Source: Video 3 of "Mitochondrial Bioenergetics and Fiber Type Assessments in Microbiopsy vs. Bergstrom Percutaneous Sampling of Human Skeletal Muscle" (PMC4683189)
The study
The authors take vastus lateralis muscle from healthy young adults with a thin (14 gauge) microbiopsy needle or a wider Bergstrom needle, prepare saponin-permeabilized fiber bundles, and compare mitochondrial measurements with or without blebbistatin, a myosin II ATPase inhibitor.

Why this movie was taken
It is one of four recordings (two needle types, each with and without blebbistatin) documenting bundle shape when ADP is added. From the text and file number, this one should be a microbiopsy bundle without blebbistatin; the frames carry no label. The bundle is in MiR05 respiration buffer held at 33-37°C on a pre-heated metal block, with 2 mM ADP, 5 mM pyruvate and 2 mM malate. It is ordinary colour video from a smartphone camera, with no stain or fluorescent marker. Single view; no scale bar or clock. The paper gives each video as 4 min; the file may play faster than real time.

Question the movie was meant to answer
Does the size, shape or integrity of the fiber bundle change over time after ADP is added without blebbistatin, and if so, how?

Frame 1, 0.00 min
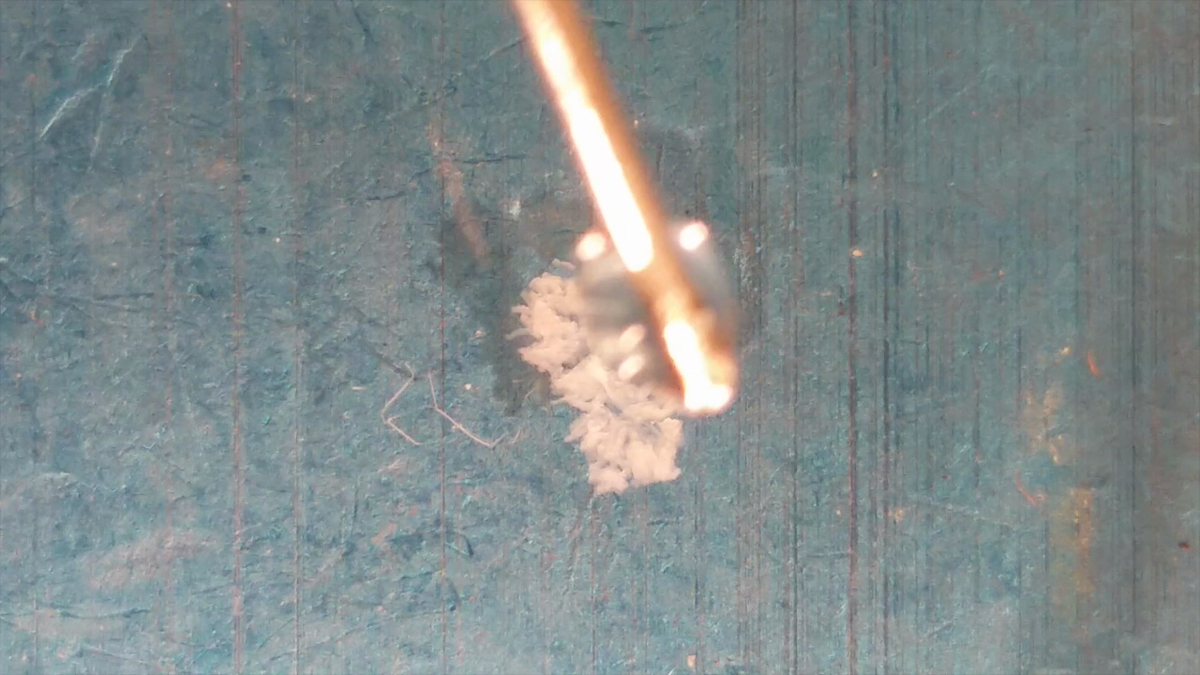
The system is a bundle of human vastus lateralis fibers whose sarcolemma has been opened with saponin, which permeabilizes this cholesterol-rich membrane while largely sparing mitochondria and sarcomeres. Soluble cytosol washes out, so the bath now sets what the mitochondria and myofilaments receive. Pyruvate and malate supply NADH to complex I. ADP enters the mitochondria through the adenine nucleotide translocase and is phosphorylated by ATP synthase, driving oxygen consumption. The ATP exported can also fuel myosin, and in other permeabilized-fiber work bundles can shorten at near-body temperature even in low-calcium buffer, probably because ADP-bound and rigor cross-bridges help switch on the thin filaments. With myosin presumably uninhibited here, the test is whether ADP makes the bundle shorten, and whether it stays intact.

At this moment the bundle is spread out and elongated: short fiber segments splay from its margins like a frayed tuft, consistent with mechanical teasing and many cut ends. Its pale, opaque look fits washed muscle that has lost blood and soluble myoglobin. An instrument tip, probably a pipette delivering ADP, and what looks like a droplet hide one side, so its full outline cannot yet be judged. One frame cannot show whether contraction has already begun.

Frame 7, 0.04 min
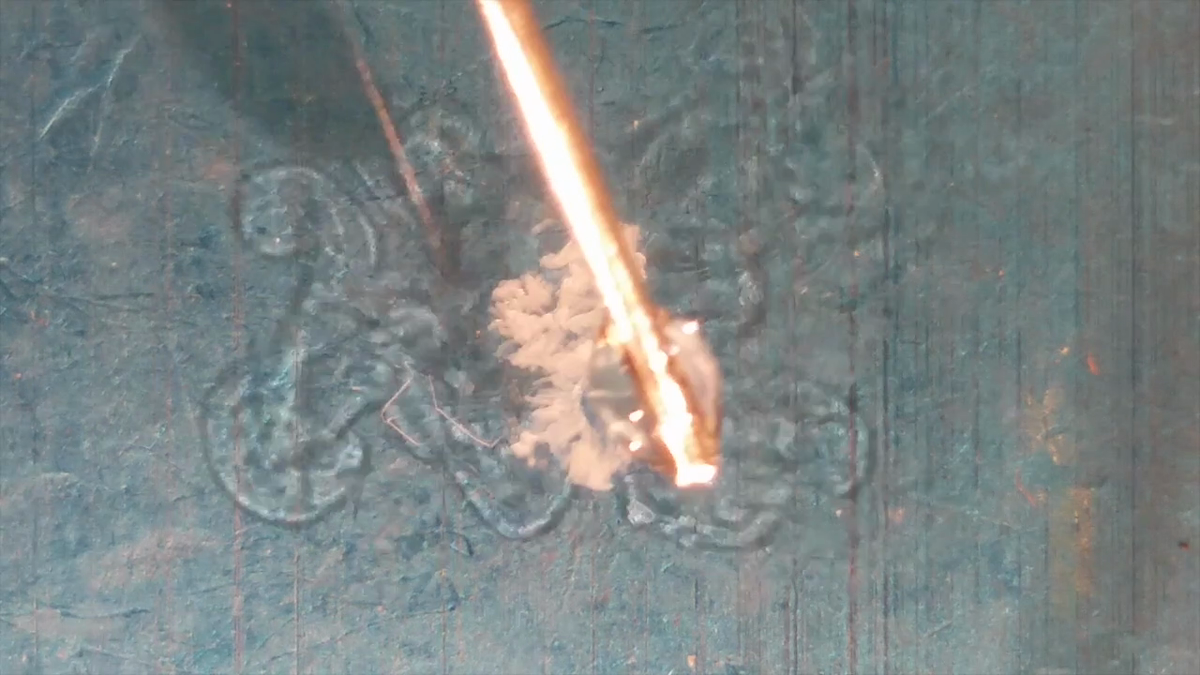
The bundle probably receives most of its ADP only at the end of this interval. The drop swells at the pipette tip while the exposed fibers keep their outline, then most of it drains into the bath, leaving a smaller remnant on the tip, and curling refractive fronts spread around the tissue. Such fronts mark incompletely mixed liquids differing in solute concentration or temperature, so they show delivery but not ADP itself. The start of the ADP response therefore belongs here, not at the first frame, where the drop was still hanging.

As the liquid spreads, the bundle shifts and its frayed end swings sideways, yet it remains one elongated mass with no clear shortening. Because this coincides with the inflow, fluid drag and refraction explain it better than cross-bridge force. ADP has probably reached only the outermost fibers; diffusion into permeabilized fibers generally takes seconds, and longer into a bundle's core. Mitochondrial phosphorylation may be starting there, but the video cannot show it.

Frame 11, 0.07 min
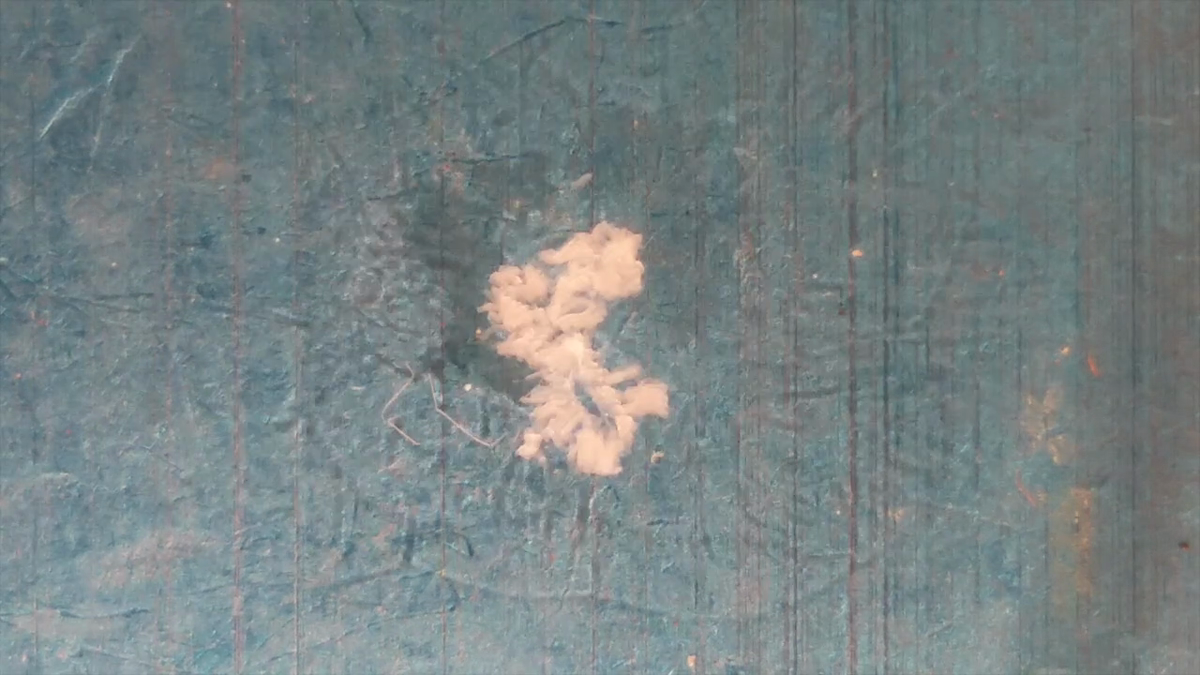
The bundle is now probably bathed in ADP throughout its surroundings, but it shows no clear contraction. The last of the drop merged with the bath midway through this interval, just before the pipette withdrew. The refractive fronts are already weaker beside the tissue, so the bath is becoming more even and ADP is probably entering the splayed outer fibers first.

The unobstructed bundle proves to be two frayed lobes joined by a narrower waist, with open gaps between fibers. Those gaps should shorten diffusion paths. No obvious contraction accompanies the end of the inflow, so the earlier swinging was mostly fluid drag. Small pieces lie free beside the main mass, but the pipette hid these areas, so teasing or flow, rather than contraction, may have loosened them. This is the first unobstructed view of the bundle, although it may not be a resting shape, because the tissue was pushed by the flow only a second or so earlier.

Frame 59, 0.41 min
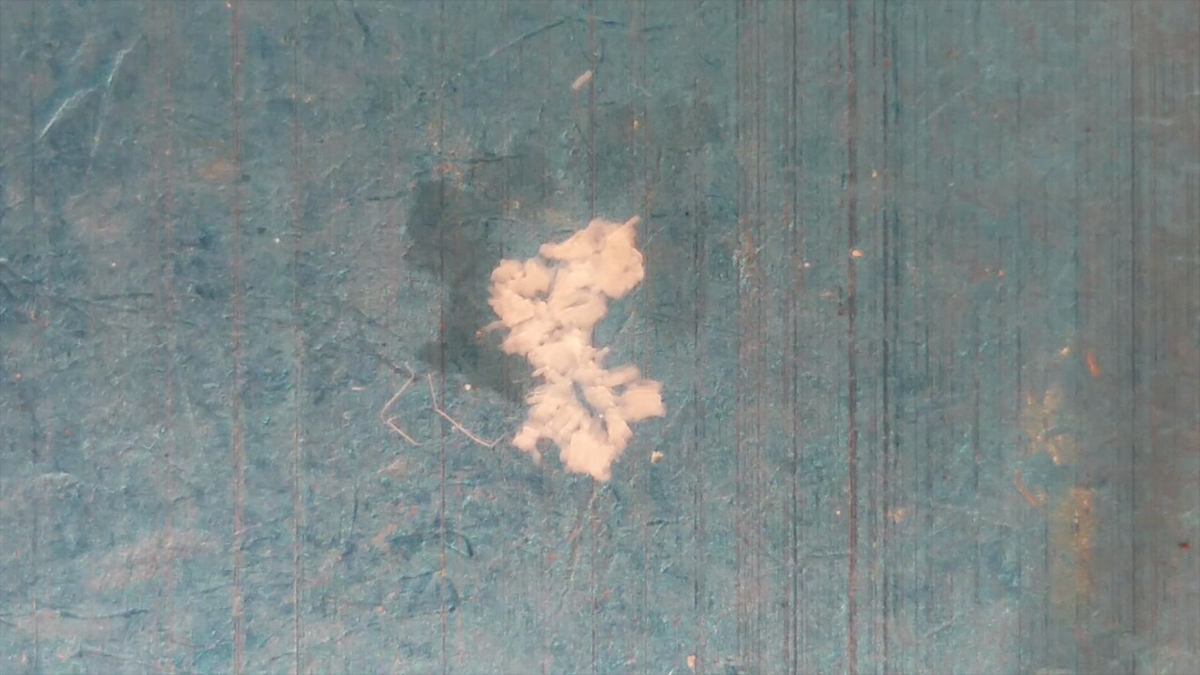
The permeabilized bundle does the opposite of contracting in its first undisturbed stretch with ADP: it becomes about 5% longer and about 6% narrower at its widest. The two steps differ in time. The narrowing comes within the first several seconds, as the flow dies, with about 1% loss of length; the lengthening then proceeds steadily for the rest of the interval, as the upper lobe moves away from the waist and the lower lobe extends and swings the other way. Fiber tips also project farther and look more angular.

Because marks inside both lobes move apart, this is stretching of the whole bundle and not only a clearer view of its tips as refraction fades. Teased fibers may be springing back and straightening after the inflow pushed them together, or mitochondrial ATP may be releasing rigor cross-bridges and letting fibers slip apart.

A loose fragment beyond the upper lobe drifts away, quickly at first and then almost stopping, as expected from dying residual flow. The main bundle stays intact. Respiration has probably begun, but shape alone cannot reveal it.

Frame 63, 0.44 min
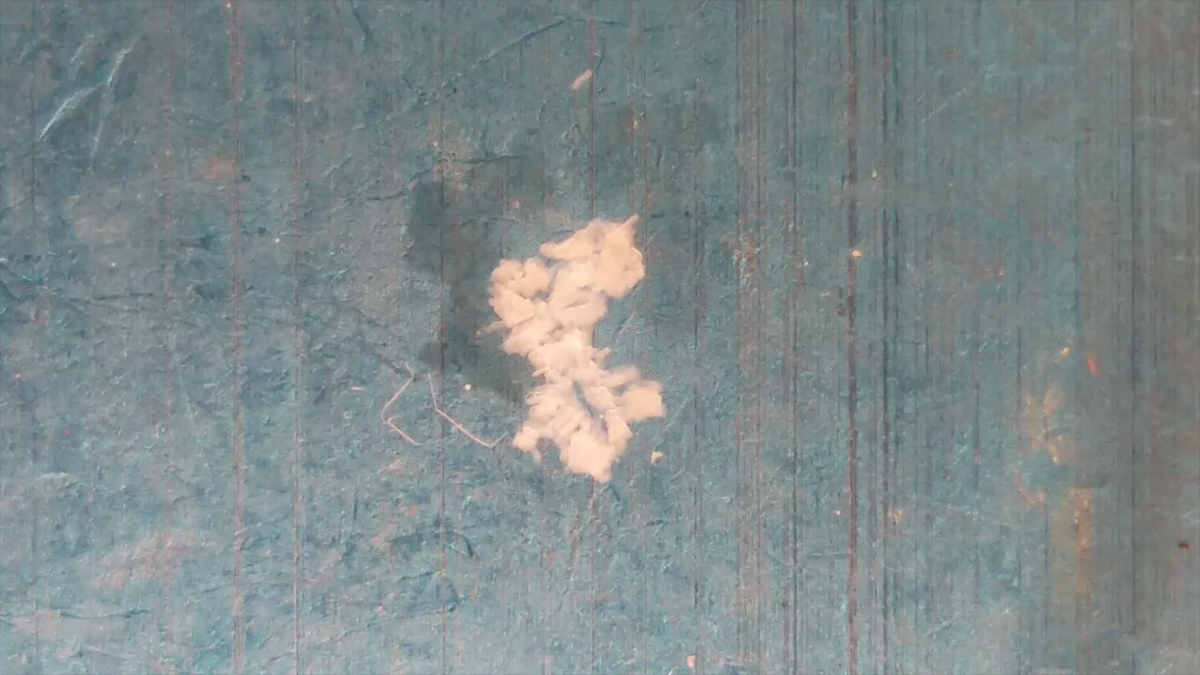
The permeabilized bundle is still lengthening, but only by roughly half a percent over this short interval: the tips of the upper lobe edge outward and the far end of the lower lobe edges the other way. Both lobes, the waist and the central gap stay in place, with no shortening or shedding of fibers. The loose fragment beyond the upper lobe has all but stopped, so residual flow is now too weak to move even a small piece, and later shape changes will be harder to blame on drag.

Lengthening that continues after the flow has died fits elastic straightening of teased fibers or slow release of rigor cross-bridges better than drag. It also does not mean inactive myosin: cross-bridges could be cycling weakly, or bearing force against neighbouring fibers and the surface beneath, without visible shortening. Mitochondria may likewise be phosphorylating ADP at a high rate without altering bundle shape. The interval argues only against a rapid contraction at this moment; a slow one needs longer comparison.

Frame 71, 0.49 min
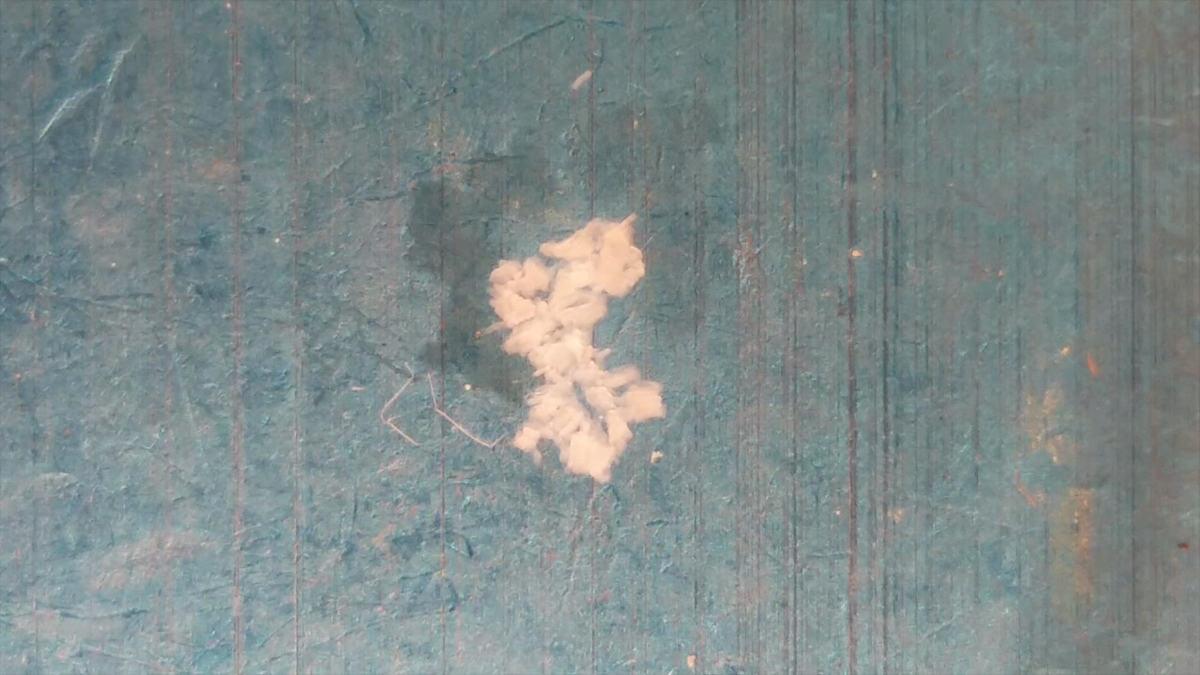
The permeabilized bundle shows no shortening: its waist and central gap hold, no new fragments separate, and its projecting fiber tips, if anything, creep outward, adding a few tenths of a percent to its length. The lengthening that followed delivery is therefore nearly spent. The piece beyond the upper lobe stays put, so the near-stillness is not a balance between flow and contraction.

About 25 seconds have now passed since ADP delivery. That is probably enough for ADP to equilibrate within the thin, splayed outer fibers, though perhaps not in the thicker lobes. If ADP or mitochondrial ATP were triggering strong, rapid shortening, those exposed tips should retract first, and they do not. This weakens the case for a fast contraction at the margins, but not for a slow one that builds as the core equilibrates or ATP and ADP levels shift. Three seconds or so of near-stillness cannot test that.

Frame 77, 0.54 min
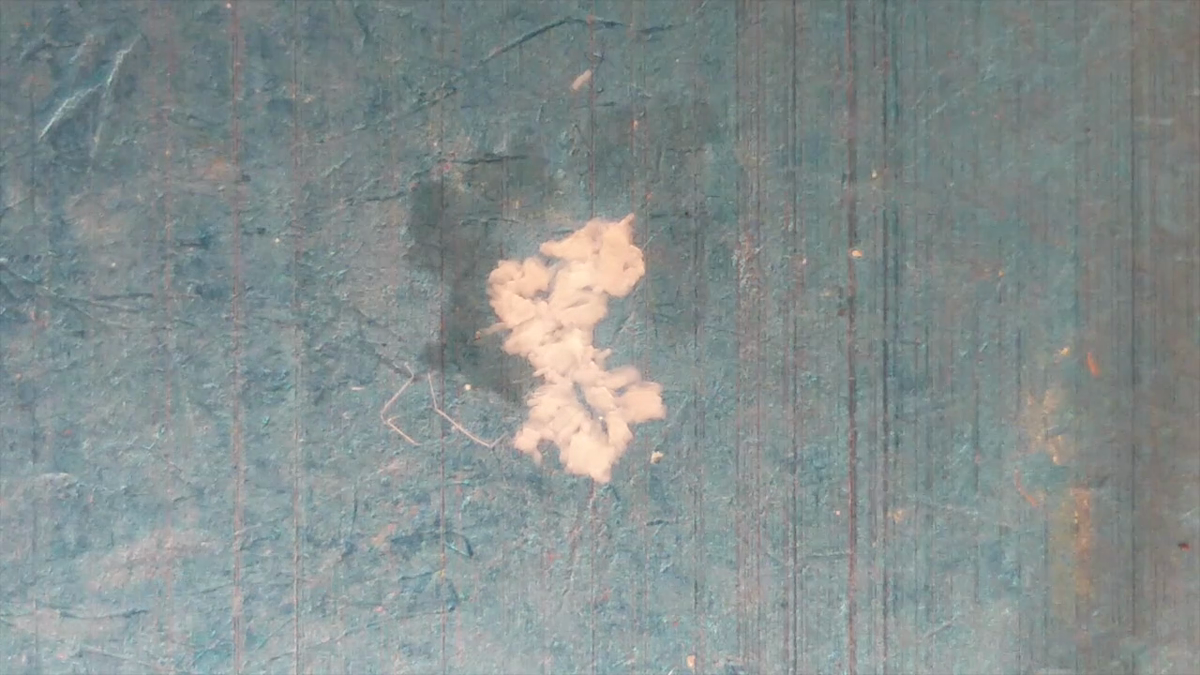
The permeabilized bundle remains mechanically quiet: its two lobes, waist, central gap and projecting fiber tips keep their positions to within a few tenths of a percent of its length, and the nearby loose pieces stay still. The fibers look slightly smoother inside the outline, but the whole scene brightens at the same moment, so camera exposure explains this better than swelling or fusion of fibers.

The bundle's ends do not appear to be clamped, so modest, coordinated cross-bridge force should be able to shorten it, although friction with the surface and the mixed fiber directions would resist. The stillness is compatible with few thin filaments being switched on, but does not prove it. MiR05 probably contributes: its EGTA keeps calcium low, and its millimolar phosphate is known from skinned-fiber work to weaken cross-bridge force. ADP works the other way, favouring strongly bound cross-bridges, so a slower contraction remains possible. These few seconds add no evidence for one, and they say nothing about the respiration rate.

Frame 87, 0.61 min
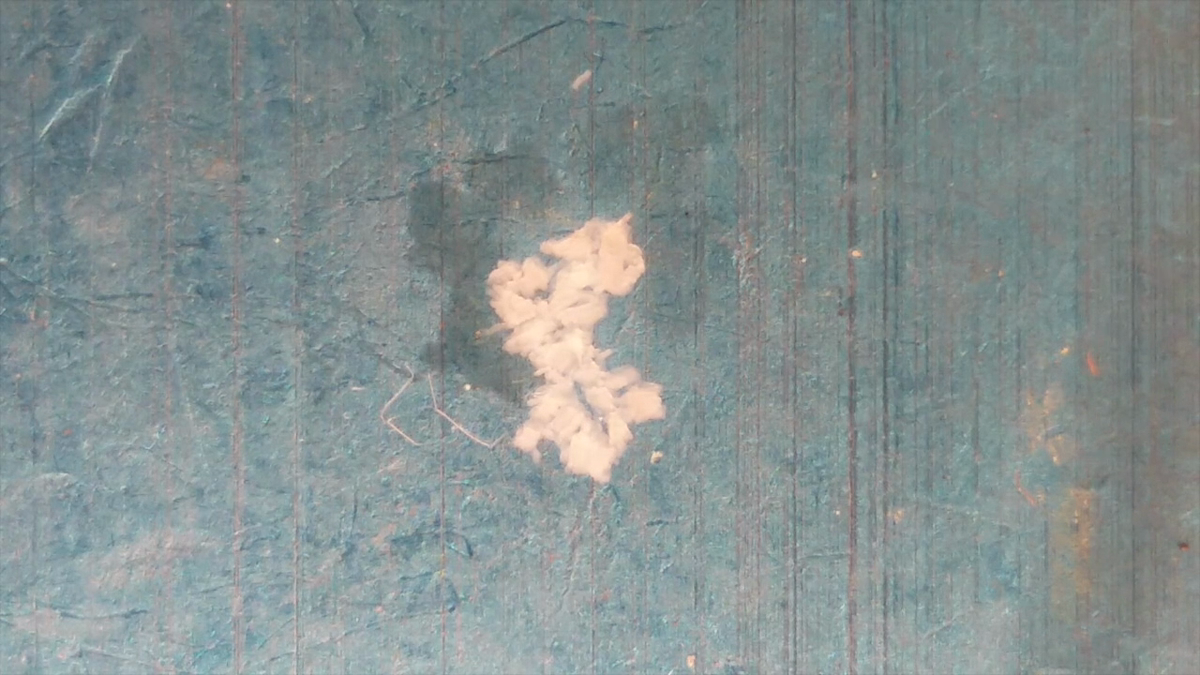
The permeabilized bundle stays mechanically quiet about half a minute after ADP delivery. Its length, waist, central gap and projecting fiber tips are unchanged beyond flicker, and no new pieces come loose, so neither shortening nor loss of integrity is detectable in these four seconds or so. The slow lengthening since delivery has now levelled off, leaving the bundle about 6-7% longer than in its first unobstructed view.

Fibers locked by rigor cross-bridges would look just as still as relaxed ones. Washing into ATP-free buffer usually leaves myosin strongly bound to actin, and added ADP tends to preserve that state until mitochondria, or adenylate kinase converting ADP to ATP and AMP, supply enough ATP for detachment and cycling. The bundle may therefore be relaxed, stiff in rigor, or a mixture of both. Outline alone cannot separate these states, and any slow contraction would have to be judged over a longer stretch, against this fully extended shape.

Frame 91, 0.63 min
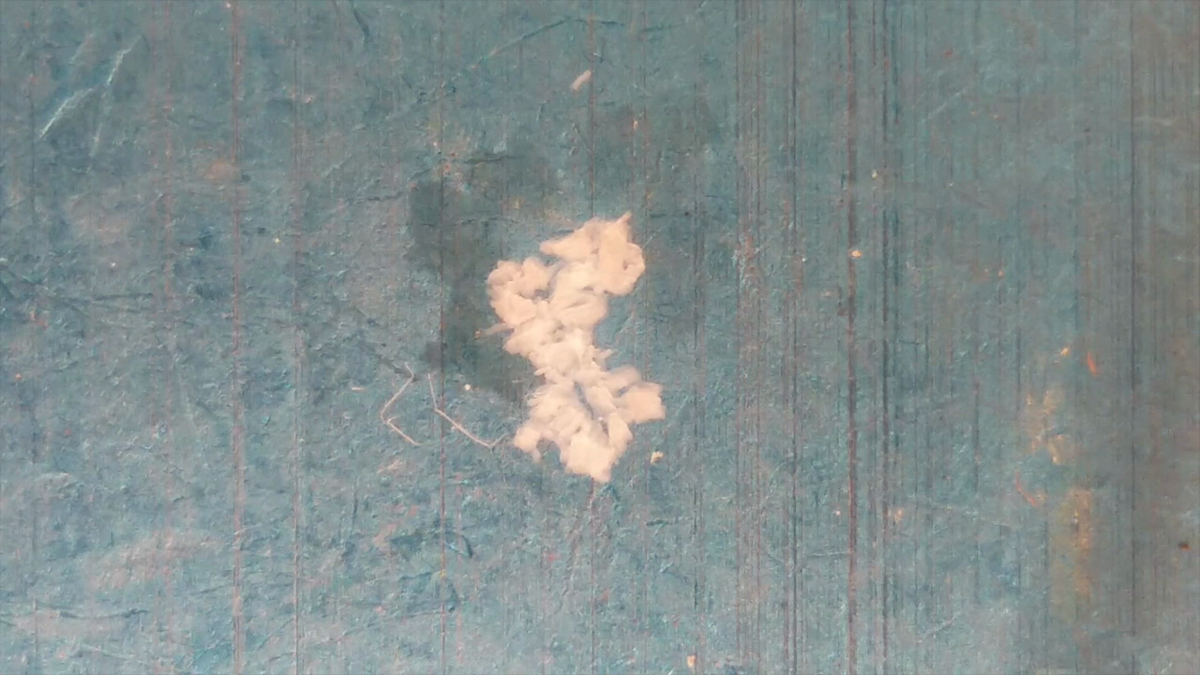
The permeabilized bundle does not visibly change over this interval of little more than a second. Both lobes, the waist, the gap in the lower lobe and the projecting fiber tips stay in place, and the neighbouring loose pieces neither move nor gain new companions, so the bundle is neither contracting nor fragmenting at a detectable rate.

Its width is as steady as its length, so there is no sign of swelling either. With the sarcolemma opened, the fibers can no longer swell as sealed osmotic compartments, although in skinned fibers the myofilament lattice can still expand or shrink with bath composition and cross-bridge state. Any such change here is too small or too slow to see. Sarcomeres could also be shortening in one stretch of a fiber while lengthening in another, leaving the outline unchanged, but that is only a possibility this view cannot test.

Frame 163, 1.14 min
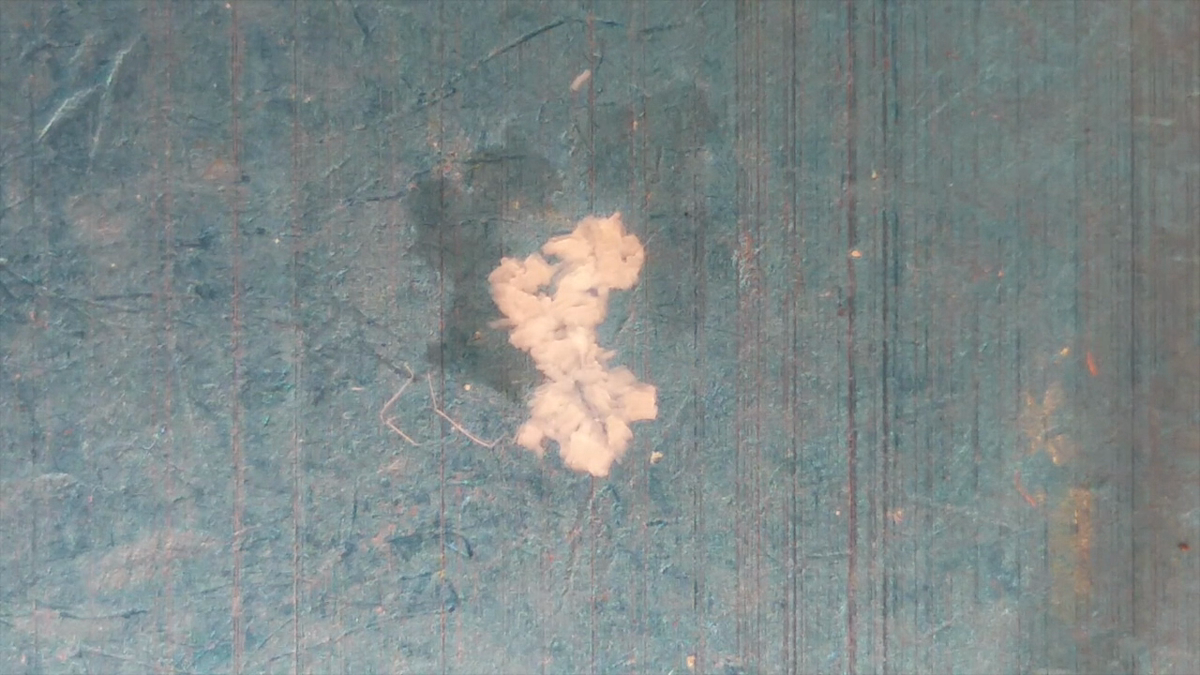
The permeabilized bundle is now drawing in slowly, the first shape change since delivery that looks like contraction and a reversal of its earlier lengthening. Over about 30 seconds, the upper fiber tip becomes shorter and blunter, the side projection of the lower lobe retracts, and the bundle's far end pulls back, shortening the whole by roughly 2% and narrowing it by about 4%. The cleft in the lower lobe closes up, while the gap in the upper lobe opens wider, so fibers are being rearranged and not simply packed closer everywhere. The movement is gradual, without a twitch-like onset, while loose pieces and surface marks stay put, arguing against flow or camera motion.

Slow myosin cycling probably drives it: ATP from mitochondria or adenylate kinase would permit cycling, while strongly bound cross-bridges, stabilized by ADP, help activate the thin filaments despite low calcium; in permeabilized heart muscle, ADP raises tension even at relaxing calcium (PMC9737397). Settling or slow recoil of teased fibers remains possible, since the change is small. No fibers visibly detach. The turn from lengthening to shortening falls near the start of this interval, roughly half a minute after ADP arrived.

